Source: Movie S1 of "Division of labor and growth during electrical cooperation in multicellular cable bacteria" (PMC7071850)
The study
The authors work with cable bacteria, long filaments of cells joined end to end that live in aquatic sediment and carry electrons along the filament between sulfide-rich and oxygen-containing zones. They grow them in sediment enrichments and use isotope labelling with nanoSIMS, cyclic voltammetry and electric potential profiles to ask how metabolism and growth are arranged along a filament.

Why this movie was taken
It supports the discussion of gliding motility, by which filaments could move within redox gradients. It is a single-panel phase contrast time-lapse with no label or fluorescent marker. The legend says two morphologically different types of cable bacteria are present: very thin filaments and filaments with a larger diameter (the large type in the authors' nanoSIMS enrichment is about 3-4 µm wide). It also says that the oxygen front was stable. Other material in the field is not identified. No clock or scale bar is visible in the supplied frames, and the frame interval is not given. About half of the file's frames are duplicates.

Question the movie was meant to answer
How do individual cable bacteria filaments move over time while the oxygen front is stable?

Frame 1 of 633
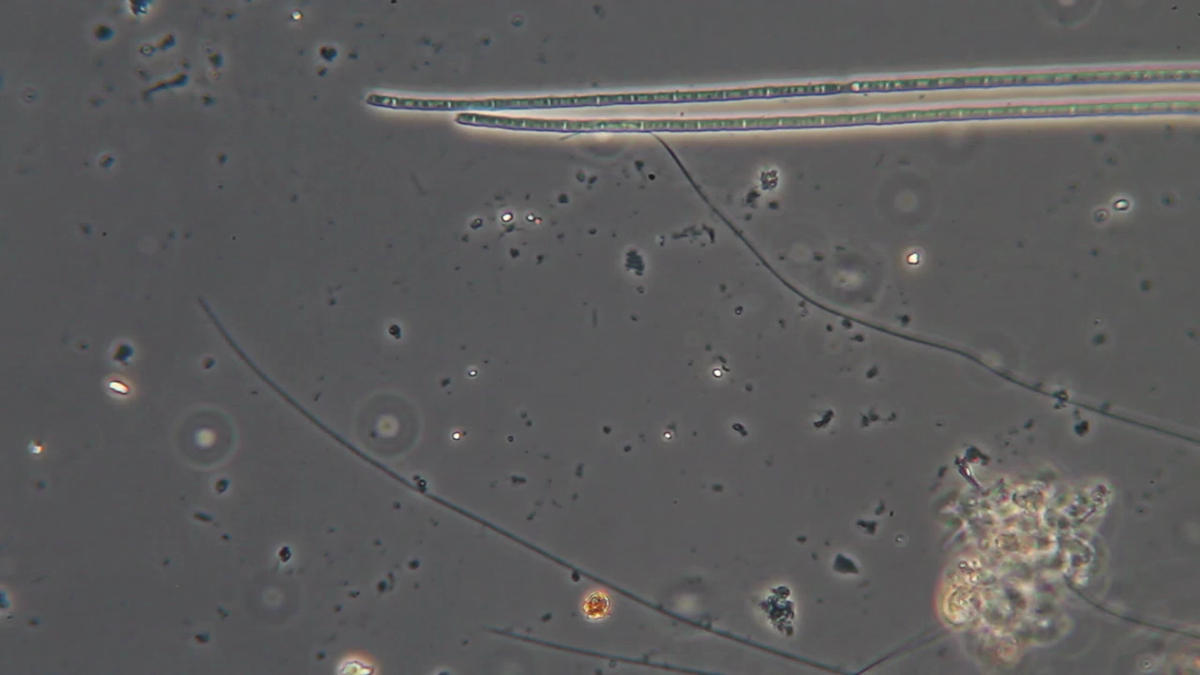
Two kinds of cable bacteria share this preparation, each filament a chain of cells joined end to end. In the two large filaments, lying side by side with free tips close together, repeated cross-marks probably reflect cell junctions, perhaps with refractile inclusions. The thin filaments are too slender here for individual cells to be resolved; two have free tips in open fluid, while another reaches the lower large filament and may touch it or pass beneath it.

In other work, cells of a cable bacterium share an envelope whose ridges hold conductive periplasmic fibres. Cells in sulfide oxidise it and pass electrons along the filament to cells that reduce oxygen. Because the two reactants are separated, a filament must keep its parts in suitable zones. Cable bacteria reposition by gliding, without flagella, probably driven by secreted polysaccharide, though the mechanism is unsettled.

The movie asks how each filament moves while the oxygen front holds steady. The filaments now appear extended and intact where visible, with gentle bends showing that the thin ones are flexible. Several run out of view, and one seems to emerge from a particle aggregate, probably sediment, that could anchor it. One frame cannot show gliding, direction or the oxygen front's position; the scattered particles offer references for separating gliding from drift.

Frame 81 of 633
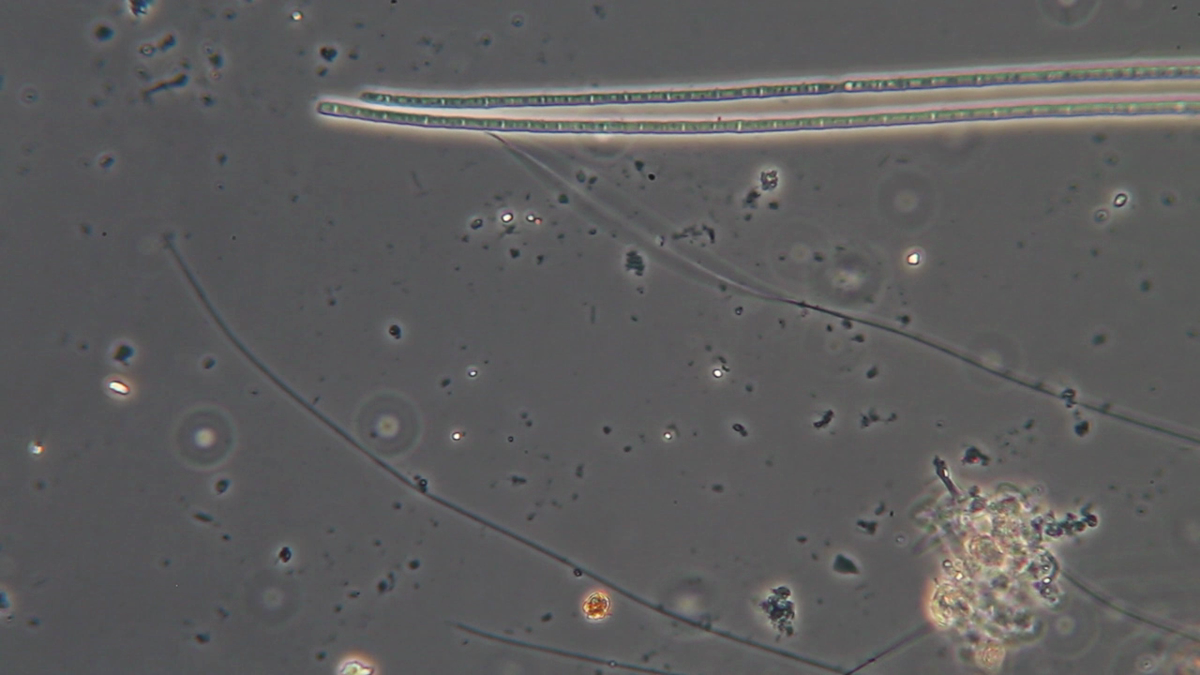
The filaments are now gliding independently. Most background particles stay put, so bulk flow is not carrying them. The lower large filament advances lengthwise at a steady pace and overtakes its neighbour, whose tip barely moves. Two filaments of one type, side by side in nearly the same local chemistry, therefore behave differently, so each probably controls its own motility.

The long thin filament also pushes its tip forward, while the short one below seems to advance, then withdraw partway, a possible reversal.

The thin filament meeting the large one straightens early as its end, lying along the large filament's edge, is carried in that filament's direction. At first the end moves nearly as far as the large filament, later less than half as far. Probably it sticks, is towed, and increasingly slips, though its own gliding could contribute. Its blurred stretch suggests it has lifted off the surface.

The aggregate shifts and changes outline, perhaps tugged by filaments, which weakens my earlier suggestion that it is a firm anchor. No frame shows the oxygen front, so this motion cannot yet be called chemotactic.

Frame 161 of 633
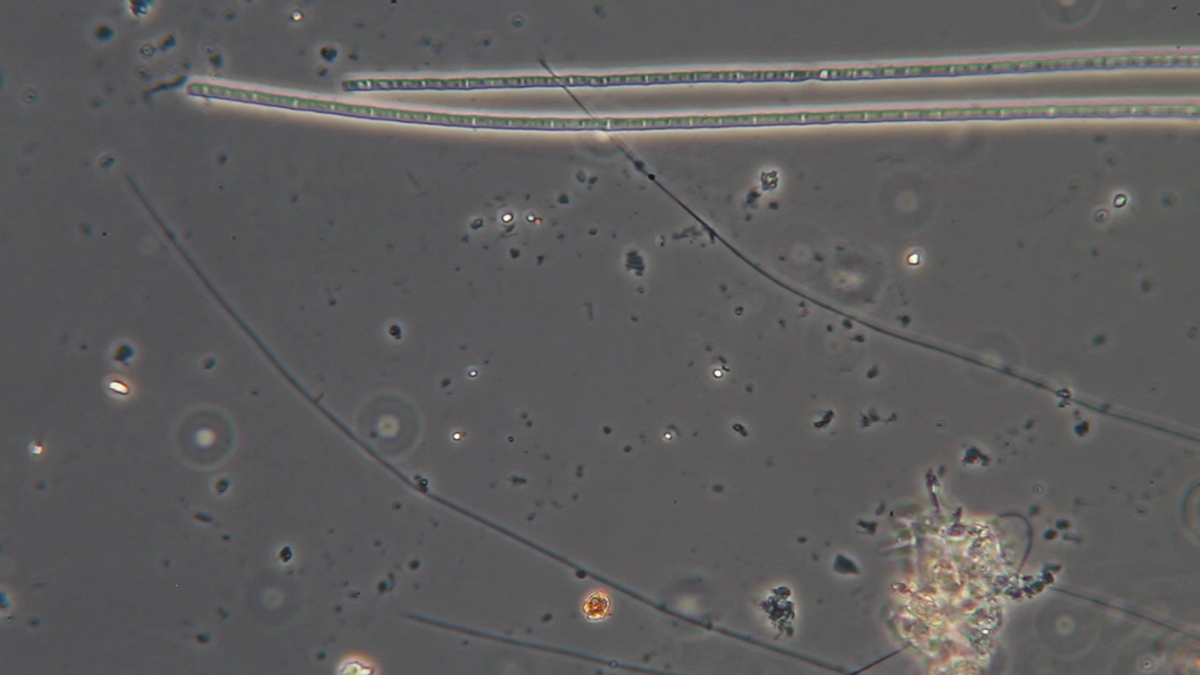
The filaments glide on at different rates, and the tow suggested earlier breaks. The lower large filament advances, while the snagged thin filament's contact point follows it but increasingly lags, so the contact was probably slipping or straining. The thin filament's end then abruptly jumps back off the contact; over the following frames it sweeps on backward more gradually, bends again, and comes to lie across both large filaments. The first jump fits release of elastic tension better than gliding, strengthening the towing interpretation, while the slower sweep could include relaxation or gliding. The large filament does not speed up when freed; it slows slightly.

The upper large filament, which had only crept, picks up speed roughly tenfold by the end, its refractile mark shifting with its tip, so the whole chain slides rather than growing at the end. Its own propulsion has probably switched on or gained grip. Both free thin filaments also advance, the short one without sustained reversal.

The aggregate moves bodily past stationary particles, and a thin loop bulges from its edge. It may be a filament buckling as it pushes against trapped material, with gliding filaments dragging the clump. A shared direction of travel might reflect a shared gradient, but none is visible here.

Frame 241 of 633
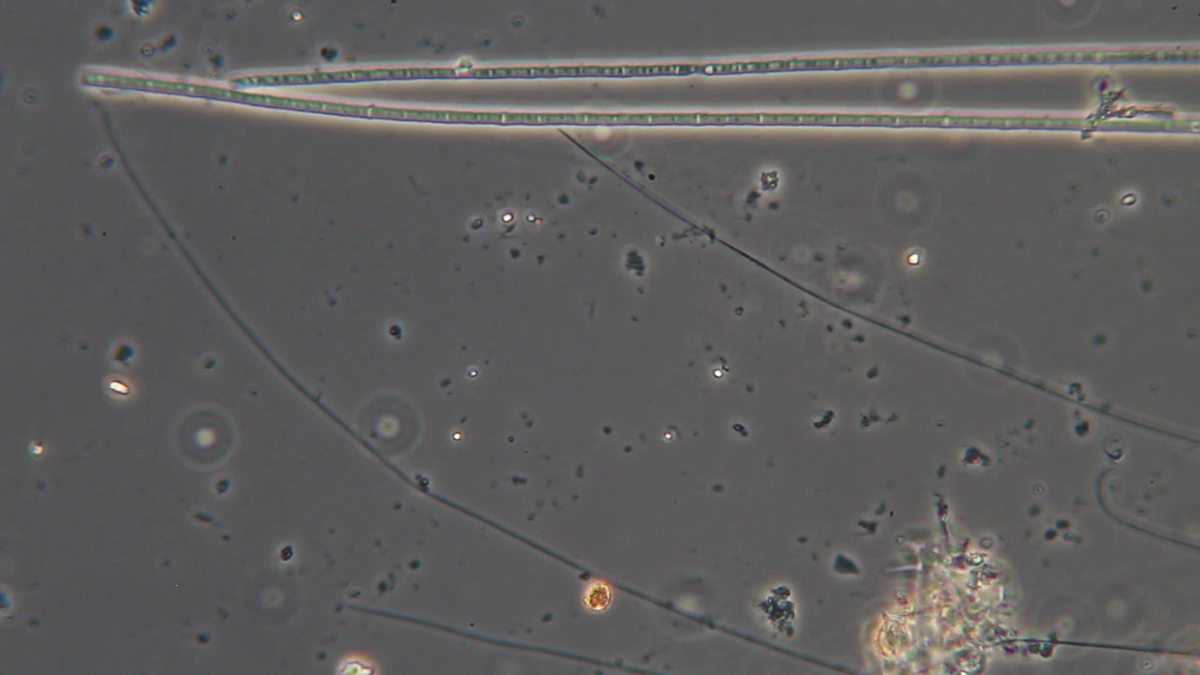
Both large filaments now glide in the same direction at similar rates. The upper one keeps gaining speed, and its refractile mark keeps pace with its tip, so the whole chain is still sliding. Since its neighbour had been moving all along, the change was probably its own. A debris clump on the lower filament advances about twice as far as the chain beneath it, so it is not simply stuck on and carried: something at the filament's surface, perhaps moving slime or adhesins, probably conveys it forward.

The snagged thin filament buckles and then snaps straight. More of its length appears beyond the debris it lies against while its free end swings off both large filaments into open fluid and its shaft kinks ever more sharply, as expected if cells behind push length into a held front. Then within a few frames the kinks vanish and the visible tip jumps back to the lower filament's edge, where its end may be hidden. That fits elastic recoil, perhaps helped by a pull from its rear.

At the aggregate, the thin loop opens into a taut line, supporting the buckling idea; reversal, release of its end or a tug from the clump could each have removed the slack. Another thin filament advances nearby, curved and hooked at its end. The two free thin filaments keep advancing.

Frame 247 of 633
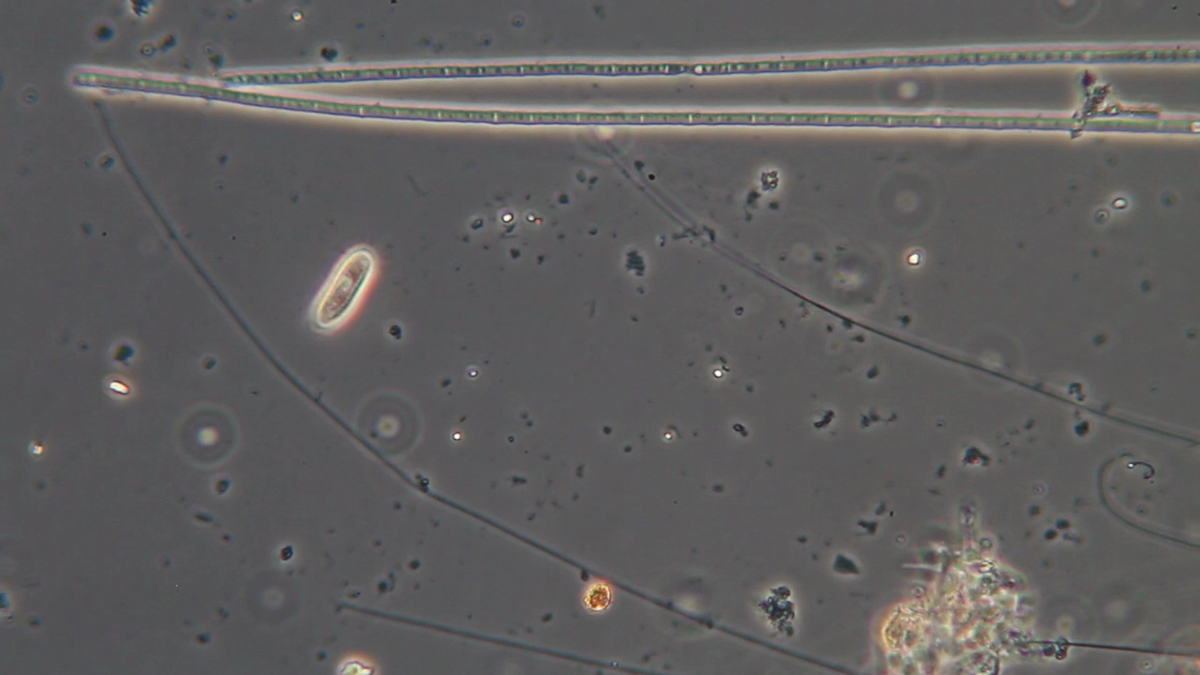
A single-celled visitor, probably a swimming protist, has entered the open fluid between the filaments. It appears within a few frames while nearby particles stay put, so bulk flow did not carry it. It is oval, granular and roughly 20 µm long, judged against the large filaments, but whether it grazes on bacteria cannot be told.

Both large filaments keep gliding forward together, and the debris clump still rides on the lower one. The snagged thin filament instead draws back from under it, against the large filament's direction, so it is not being towed now. Elastic recoil or its own reversal could explain this. Its end portion blurs and doubles, probably because it has lifted out of focus.

At the aggregate, the taut thin filament and clump shift backward together, which favours a filament reversing and pulling its load over simple release of slack. The hooked filament curls more tightly at its tip, perhaps because it is pushing against resistance.

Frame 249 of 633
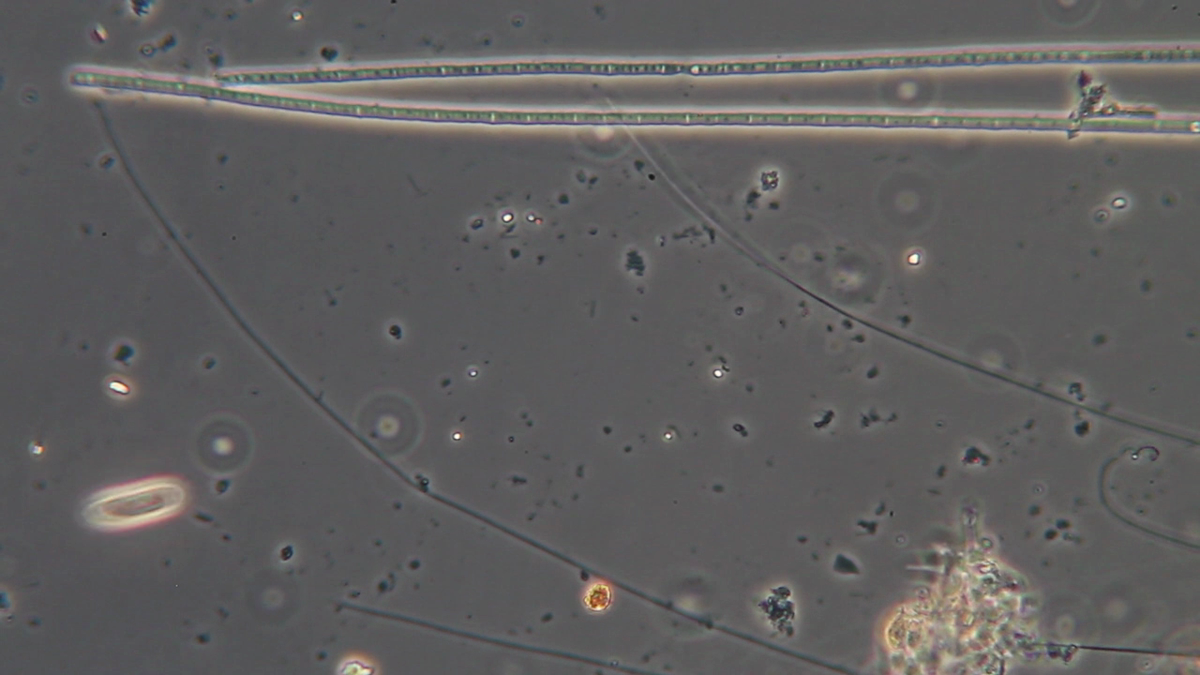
The oval cell swims off fast, which strengthens the protist reading. Between consecutive distinct images it covers roughly three body lengths and turns its long axis, while nearby particles hold their places and the large filaments slide forward barely at all. That gap separates swimming, probably by cilia or flagella too fine to resolve here, from gliding along a surface. Its straight-line route would cross the long thin filament, which is not displaced, and the cell now looks blurred, so it probably swam above the filament. Nothing indicates grazing.

The snagged thin filament moves again. Its end portion, doubled before, is now a single faint curve crossing the lower large filament into the gap between the two. The doubling was therefore more likely rapid movement during image capture than lost focus alone, and the withdrawal noted earlier was not lasting. Elastic recoil seems likely, though a swimmer's wake could have nudged it. The hooked filament stays tightly curled at its tip.

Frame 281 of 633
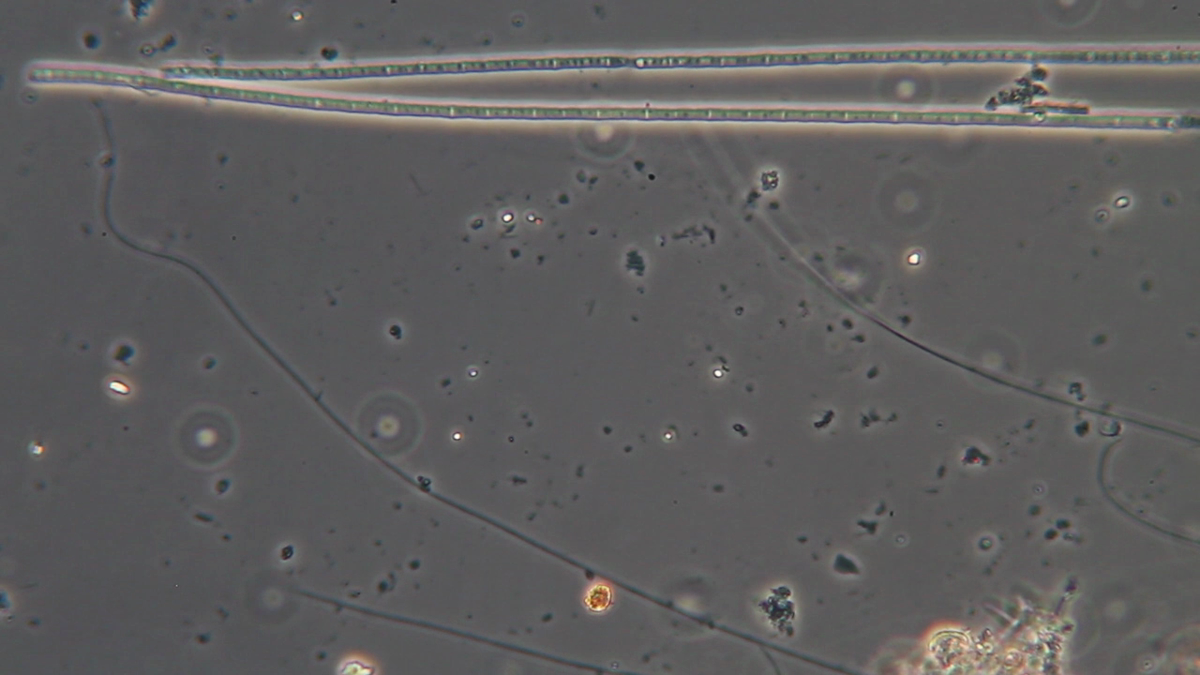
The long thin filament is buckling. Its tip stalls beside the lower large filament while a gentle bend behind it steadily deepens into an S, and the shaft farther back stays nearly in line. Cells behind probably keep gliding and push length into a front that cannot move on, as expected if thrust is spread along the chain rather than made at the tip. The tip does not follow the passing large filament, so towing looks unlikely here.

Both large filaments keep gliding, the upper one now slightly faster. The short thin filament also advances. The aggregate retreats almost out of view, still consistent with a filament hauling it.

The snagged filament's end stays faint and doubled as it draws back from the large filaments, so lost focus explains that doubling better than rapid movement.

The protist pauses in sharp focus, shifts slightly, then leaves. Its earlier blur was therefore probably motion, which weakens my claim that it swam above the filament.

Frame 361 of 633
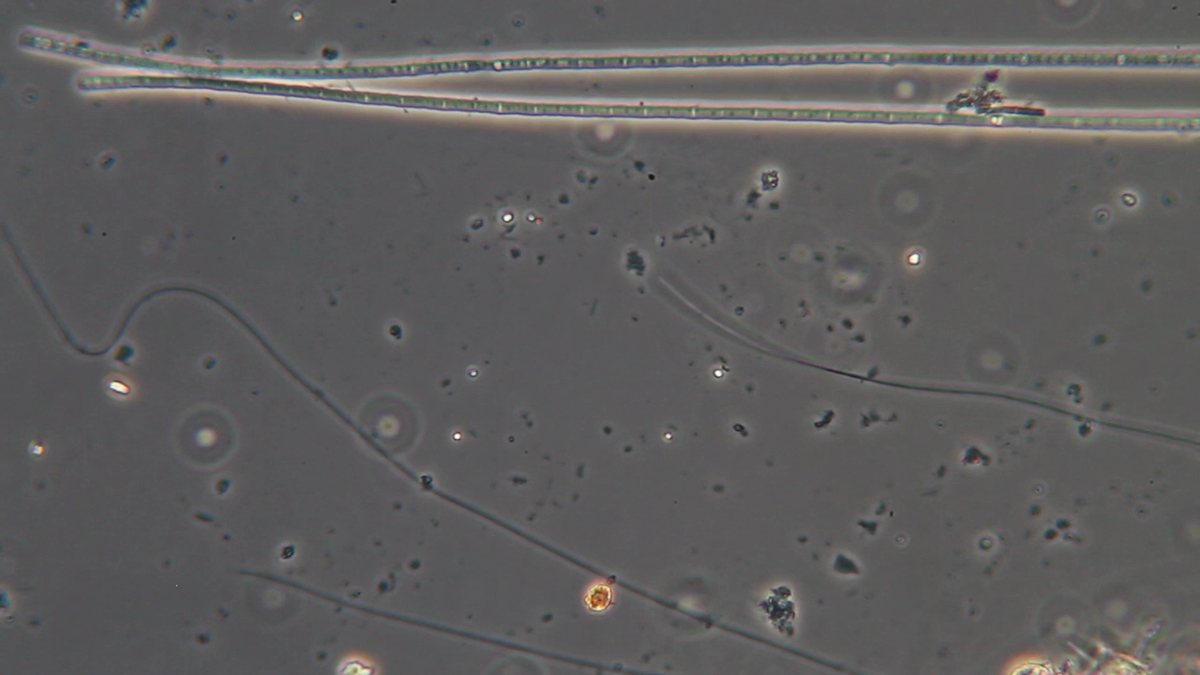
The lower large filament reverses suddenly, while its neighbour keeps gliding forward. Its tip first advances out of view, then marks along its chain slow to a standstill. After a pause the whole chain snaps back about two and a half filament widths between consecutive distinct images, bringing the tip back into view, and then keeps withdrawing faster than it had advanced. Stall followed by a jump suggests strain stored against an unseen hold and then released; the lasting withdrawal afterwards probably reflects reversed propulsion, though a pull from its unseen part is possible. The upper filament's steady advance argues against flow and supports independent control. The debris clump, now reaching toward the upper filament, creeps forward while the lower one stands still, jumps back with most of the snap, then lags, so its attachment slips.

The long thin filament's S deepens as its tip is drawn back past stationary particles. Its front then swings outward while the bend persists. Probably stored bending tension relaxes as rear cells keep feeding length forward.

The snagged filament withdraws clear of both large filaments, and the hooked one retreats with the aggregate, whereas the short thin filament still advances. With the oxygen front reported stable, these opposite movements need no shift in that front.

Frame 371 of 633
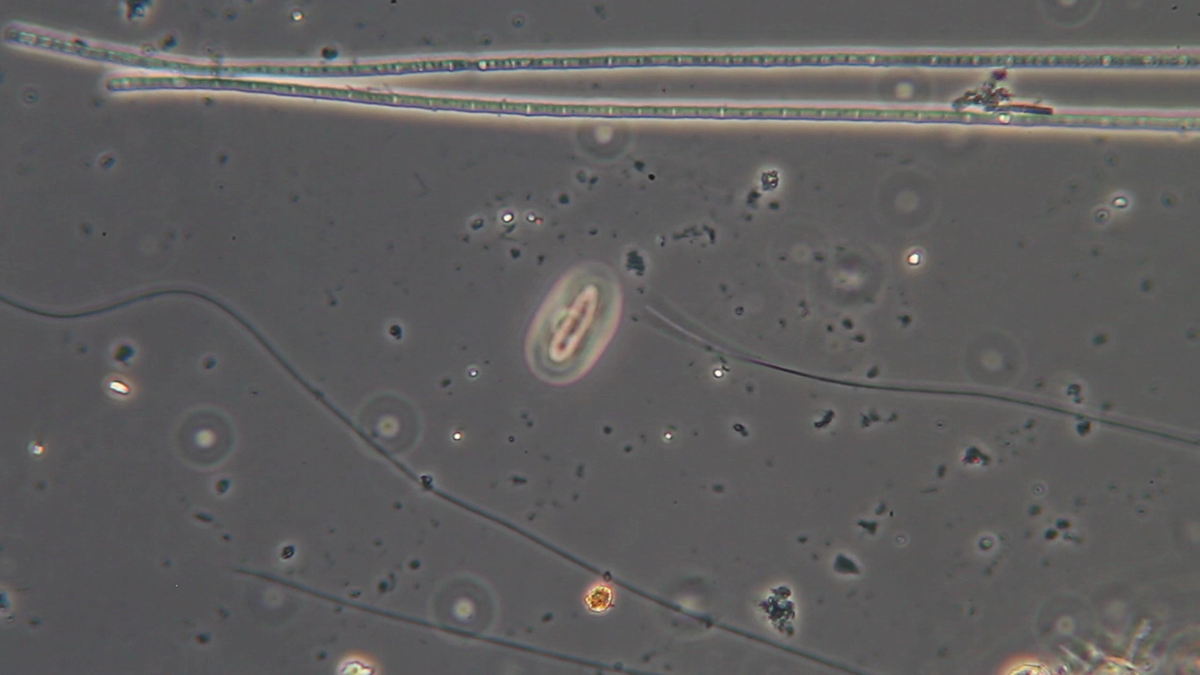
The long thin filament abruptly loses its sharp S-bend as an oval swimmer, probably the earlier protist, reappears over it. Until then the bend barely changes; its front then drops into a shallow wave while the crest and the shaft behind it stay put. This probably releases stored bending, with the rear still held by adhesion and the front loosely attached. The swimmer's wake or a brush with its body could have freed it, though slip on its own is possible. The swimmer, out of focus and so probably in another plane, then turns and crosses to the snagged filament's tip, with no sign of grazing.

The large filaments keep separating: the lower one withdraws as the upper one glides slowly forward. The debris clump moves back only about a third as far as the lower filament, so it still slips. The snagged filament's free end swings farther from them and edges forward, so its withdrawal has stopped. That swing began before the swimmer appeared.

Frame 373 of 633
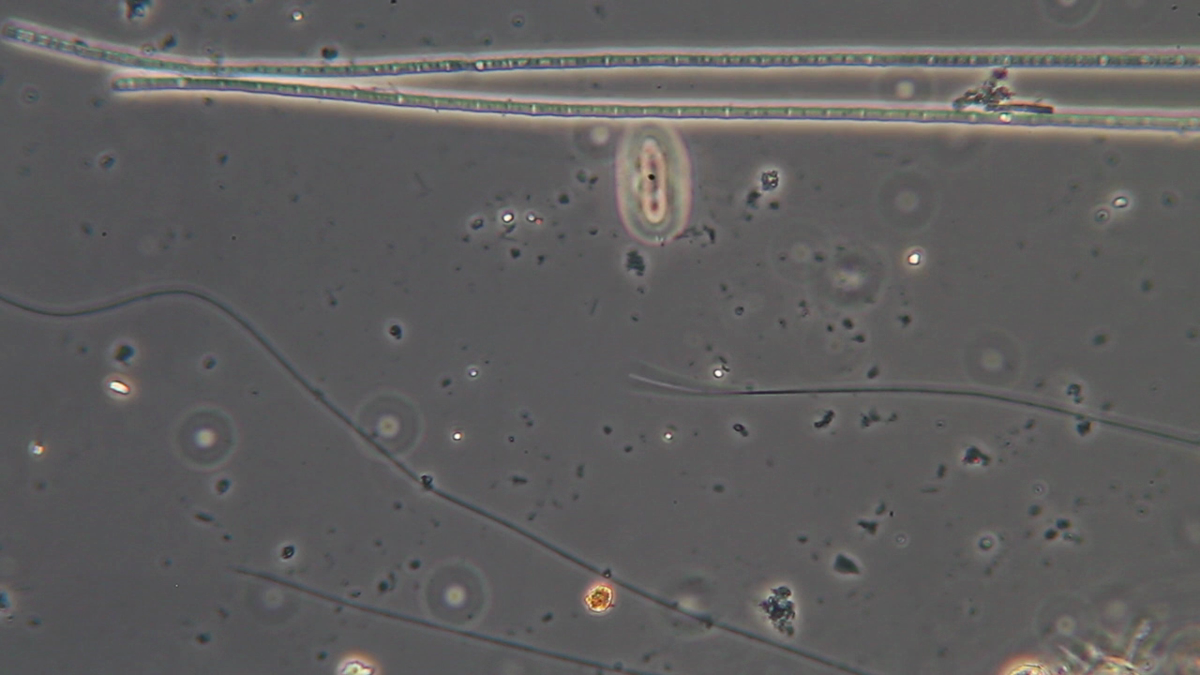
The snagged thin filament's free end swings sharply away from the large filaments as the swimmer darts past its tip toward them. Over this brief interval the filament's front straightens, while its shaft farther back stays put beside stationary debris, so it pivots on a held rear. The end is still faint and doubled, so it is probably lifted off the surface and easily deflected.

The swing was already under way before the swimmer arrived, but this step looks too abrupt for gliding. The swimmer's wake probably helped, since it pushes water backward as it swims and the tip moved opposite to its course. A brush of its body or elastic recoil remains possible.

The swimmer covers a little over one body length and turns its long axis. A sharp, undisplaced particle shows through its blurred body, supporting a different plane from the surface.

The lower large filament withdraws slightly. The long thin filament keeps its new shallow wave, so that relaxation has lasted.

